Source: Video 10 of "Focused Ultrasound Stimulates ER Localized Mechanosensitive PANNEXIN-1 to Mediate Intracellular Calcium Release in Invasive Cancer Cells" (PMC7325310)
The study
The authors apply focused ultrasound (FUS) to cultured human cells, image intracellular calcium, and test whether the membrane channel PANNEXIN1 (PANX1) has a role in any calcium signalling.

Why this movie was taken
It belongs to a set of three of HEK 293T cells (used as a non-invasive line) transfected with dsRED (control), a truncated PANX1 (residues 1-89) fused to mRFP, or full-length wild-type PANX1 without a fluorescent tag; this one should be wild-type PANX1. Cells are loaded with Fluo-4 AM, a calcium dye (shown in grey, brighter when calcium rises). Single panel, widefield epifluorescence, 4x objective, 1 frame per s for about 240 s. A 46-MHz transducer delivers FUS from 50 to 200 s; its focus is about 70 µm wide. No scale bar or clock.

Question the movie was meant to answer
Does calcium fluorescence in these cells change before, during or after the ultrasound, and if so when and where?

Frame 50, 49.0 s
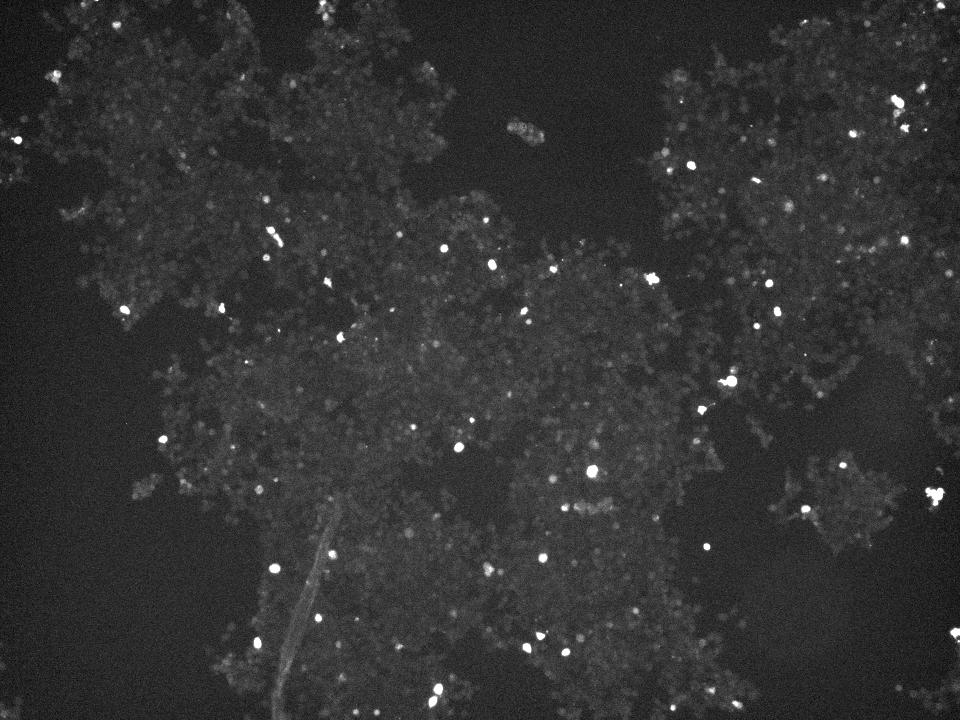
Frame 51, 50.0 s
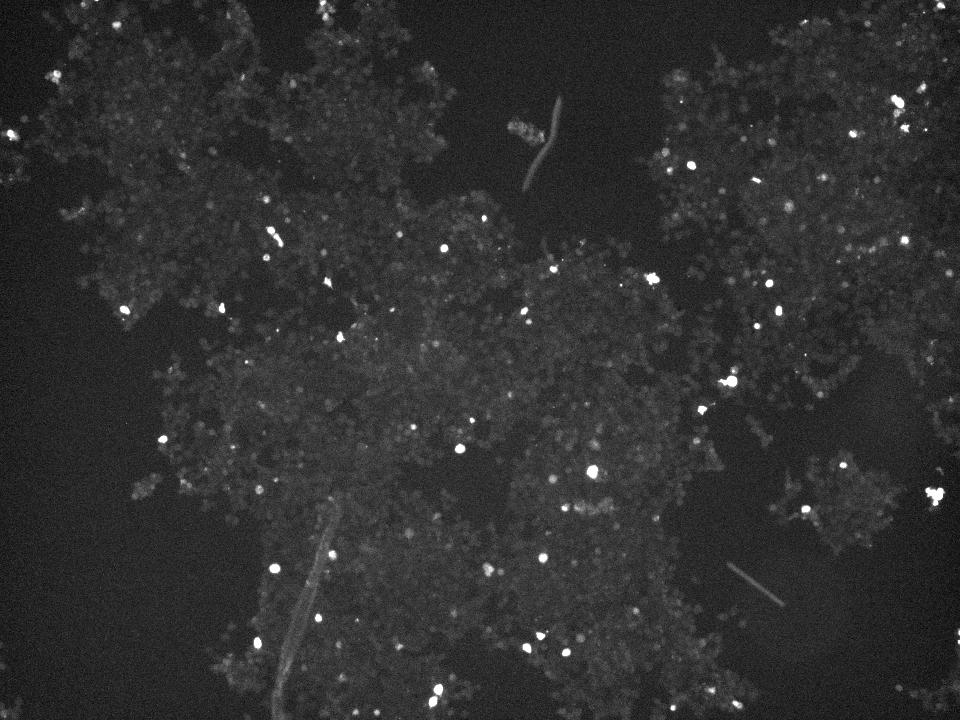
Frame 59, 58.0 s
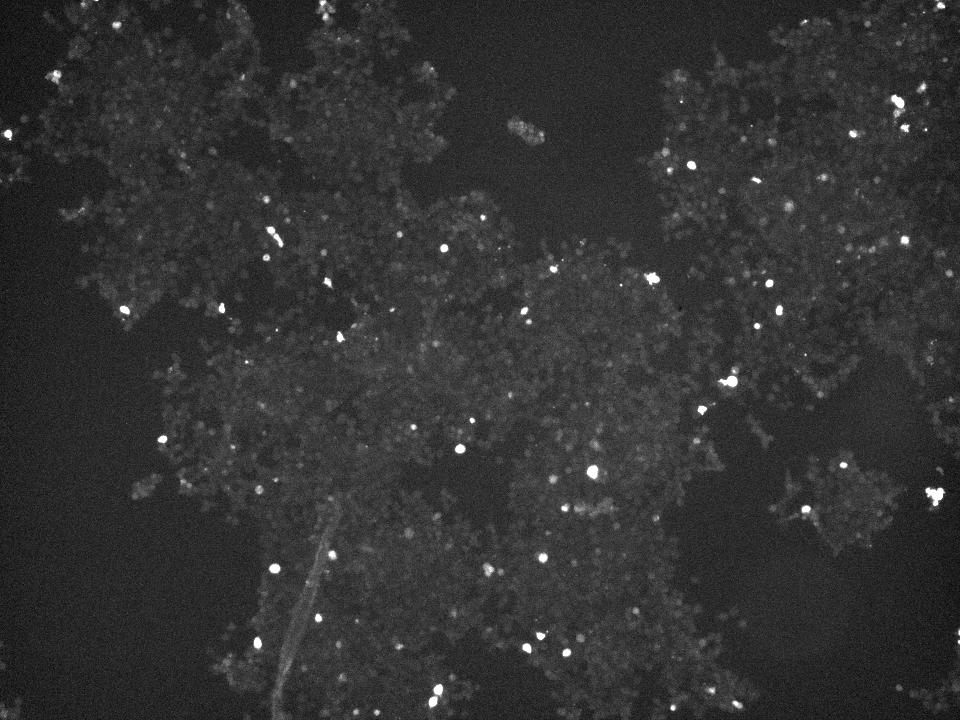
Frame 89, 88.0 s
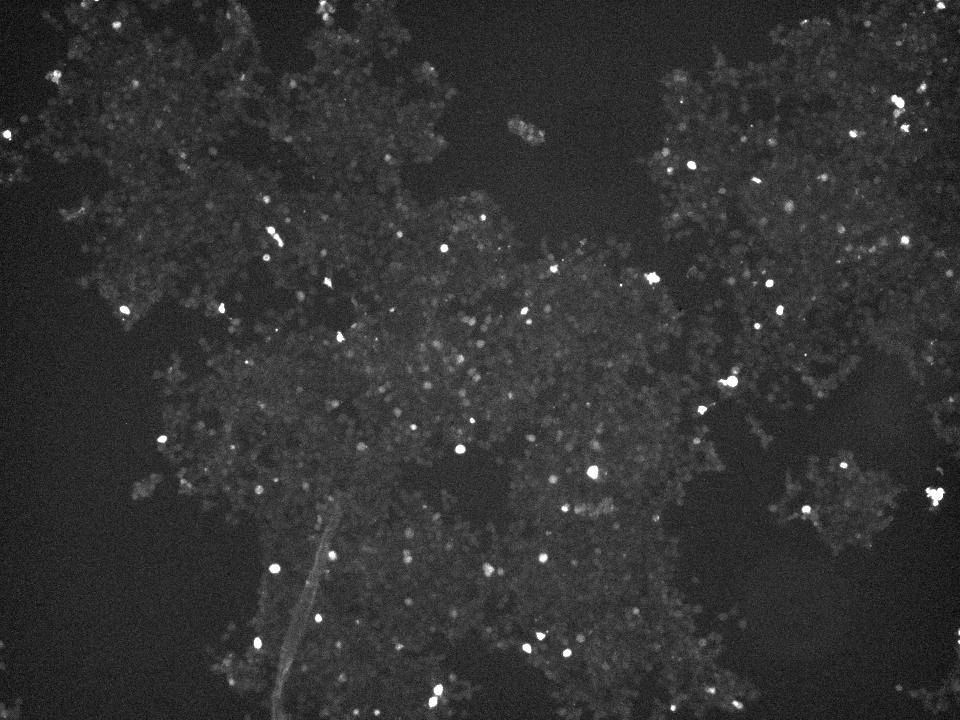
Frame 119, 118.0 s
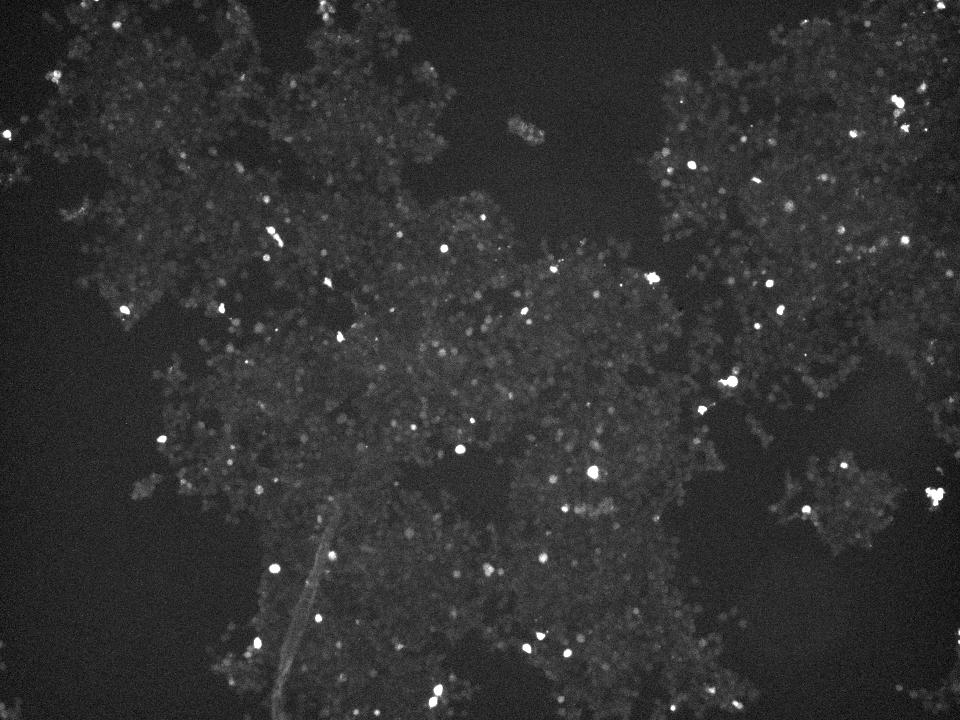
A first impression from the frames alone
Delayed, focus-centred calcium recruitment that is scattered, not a smooth wave. Frames: no collective rise for about 17 s of ultrasound, then isolated cells brighten near the probable focus, and more join farther out until about 113 s. Quiet cells remain between responders. Established: a direct mechanosensitive channel current usually begins within a second or so, and HEK cells carry P2Y receptors. Inference: the cells seem to integrate a slow signal to a per-cell threshold, such as extracellular ATP, gradual PANX1 opening or slow warming. The scatter would then reflect cell-to-cell differences in PANX1 or receptor level. This ragged spread differs from the fast waves reported in invasive cancer cells.

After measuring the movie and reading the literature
Ultrasound recruits scattered calcium responses late, near focus
In one movie thought to show cells carrying extra PANX1 channel, calcium stays quiet for about 22 seconds of ultrasound, then scattered cells light up; closeness to the focus strongly raises the chance of a response but only weakly sets its timing, and an apparent earlier response can be made by a diffuse background glow.

What cannot be decided comes first. There is one movie for this construct, its label is only probable, and no sham, ATP, blocker or temperature test exists for these HEK responses. Mechanism is inference.

What is seen: ultrasound starts at 50 s, and 2 of 176 calcium events fall between 56 and 72 s, then 91 between 72 and 120 s. Synthetic transients placed in the quiet period are recovered over 90% of the time, so the silence is real. Debris streaks point back to a focus near frame centre. Responses crowd there: 24 of 117 detected cell blobs within 150 um, 16 of 1489 beyond 600 um. Bright and quiet cells sit side by side.

Timing is only weakly tied to distance (rho 0.29, n=155), and neither front model explains more than about 7% of it. One measurement goes the other way: within 150 um of the streak focus the order is stronger (rho 0.52, n=31, about 3 um/s), but it fades at 100 or 200 um or if the focus is shifted. A brief slow front near the focus remains possible. Neighbours do not fire together; 20% synchronous pairs would have been detected, 10% might be missed.

Within 150 um, dsRED and plain HEK movies have 1 event each against 31 here. The truncated-PANX1 movie has 10, starting at 89 s, so it shares the pattern weakly. PC-3 cells with PANX1 knocked down also respond late and sparsely. Late sparse recruitment therefore looks like a weak form of a shared response, not a signature of full-length PANX1. Slow ATP signalling fits the paper's ATP data, but the truncated construct is reported not to raise ATP release, which counts against ATP as the only cause. Some far events may be spontaneous.

A warning about early responses: at onset a diffuse glow spreads over part of the field, also over cell-free medium. The paper's stated threshold without local background subtraction turns it into 150 false first responses at 55-66 s, 8 after subtraction. Fig 4D WT shows a band at that time. Its range is wider than mine, ROI size changes the count, and the truncated-PANX1 movie does not reproduce its panel, so the link is a suspicion, not a finding.

Verdict: observation confirmed; explanation plausible and untested. The nearest work (PMC5545605, opened) already reports delayed focal waves in cancer cells, and Fig 4D plots the late response. Sparse, weakly ordered recruitment in HEK is what remains new.

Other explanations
1) Background glow or focus artefact makes the late events. Rejected: discrete rise-and-fall cell signals survive background subtraction and are visible in raw frames. About 3%.
2) Slow cell-intrinsic or ER PANX1 opening, with no messenger. For: S9 cluster with the ER-restricted construct. Against: most S10 responders lie beyond 150 um (124 of 155), outside the 70 um beam. About 15%.
3) Cumulative shear from streaming acting on each cell. For: moving debris at onset and streaming shear raising calcium in Piezo1 HEK293T. Against: dsRED and plain HEK give 1 event each within 150 um, so the construct would have to add the sensitivity. About 17%.
4) Slow warming. Not measured; low duty cycle argues for little. About 5%.
5) Spontaneous activity. Cannot explain the focal excess (31 vs 1 and 1 within 150 um), but may supply some far events: beyond 600 um, 72-120 s, S10 13 vs S8 8, S9 3, S2 1. As full explanation about 2%.
6) Dish, density or batch difference instead of the construct. Not excluded with one movie per construct and a probable label. About 8%.

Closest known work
Nearest: PMC5545605 (Weitz 2017, passages opened): FUS starts a wave in invasive PC-3 and DU-145 after 5-25 s at about 50-100 um/s, over 1 mm, attributed to an extracellular messenger; the delay is taken as a second-messenger sign. Same: set-up, delay, focal origin. Left as new: sparse, graded, weakly ordered recruitment in PANX1-transfected HEK.
PMC7325310 (source, opened): plots the same experiment; does not describe delay, scatter or ordering in HEK.
PMC5640625 (passages opened): mechanically started astrocyte wave, distal part by ATP at about 9 um/s; HEK293+GCaMP2 cells respond to it. No ultrasound or PANX1.
PMC7804118 (passages opened): streaming shear from a 33-MHz device raises calcium in Piezo1 HEK293T. Single cells, another channel.
PMC4639624 (abstract opening only, not opened): PANX1 ATP release in odontoblast communication after mechanical stimulation.

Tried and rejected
First detector (maximum rise over baseline): hundreds of false peaks in all movies and a spike at 50 s; replaced.
Responder fraction of 30% near focus: rejected, because unmatched events were in the numerator; now 21% within 150 um.
Glow as calcium or lamp change: rejected. Cell-free medium rises like cell sheet (4.14 vs 3.47 grey levels) and the change does not scale with brightness (slopes 0.011, -0.047). That flow carries it is inferred from its timing and the debris motion.
Single constant-speed or diffusive front over the whole field: R2 0.07 or less.
Cell-to-cell relay: 20% synchrony excluded, 10% not.
"Absent from S9": withdrawn.

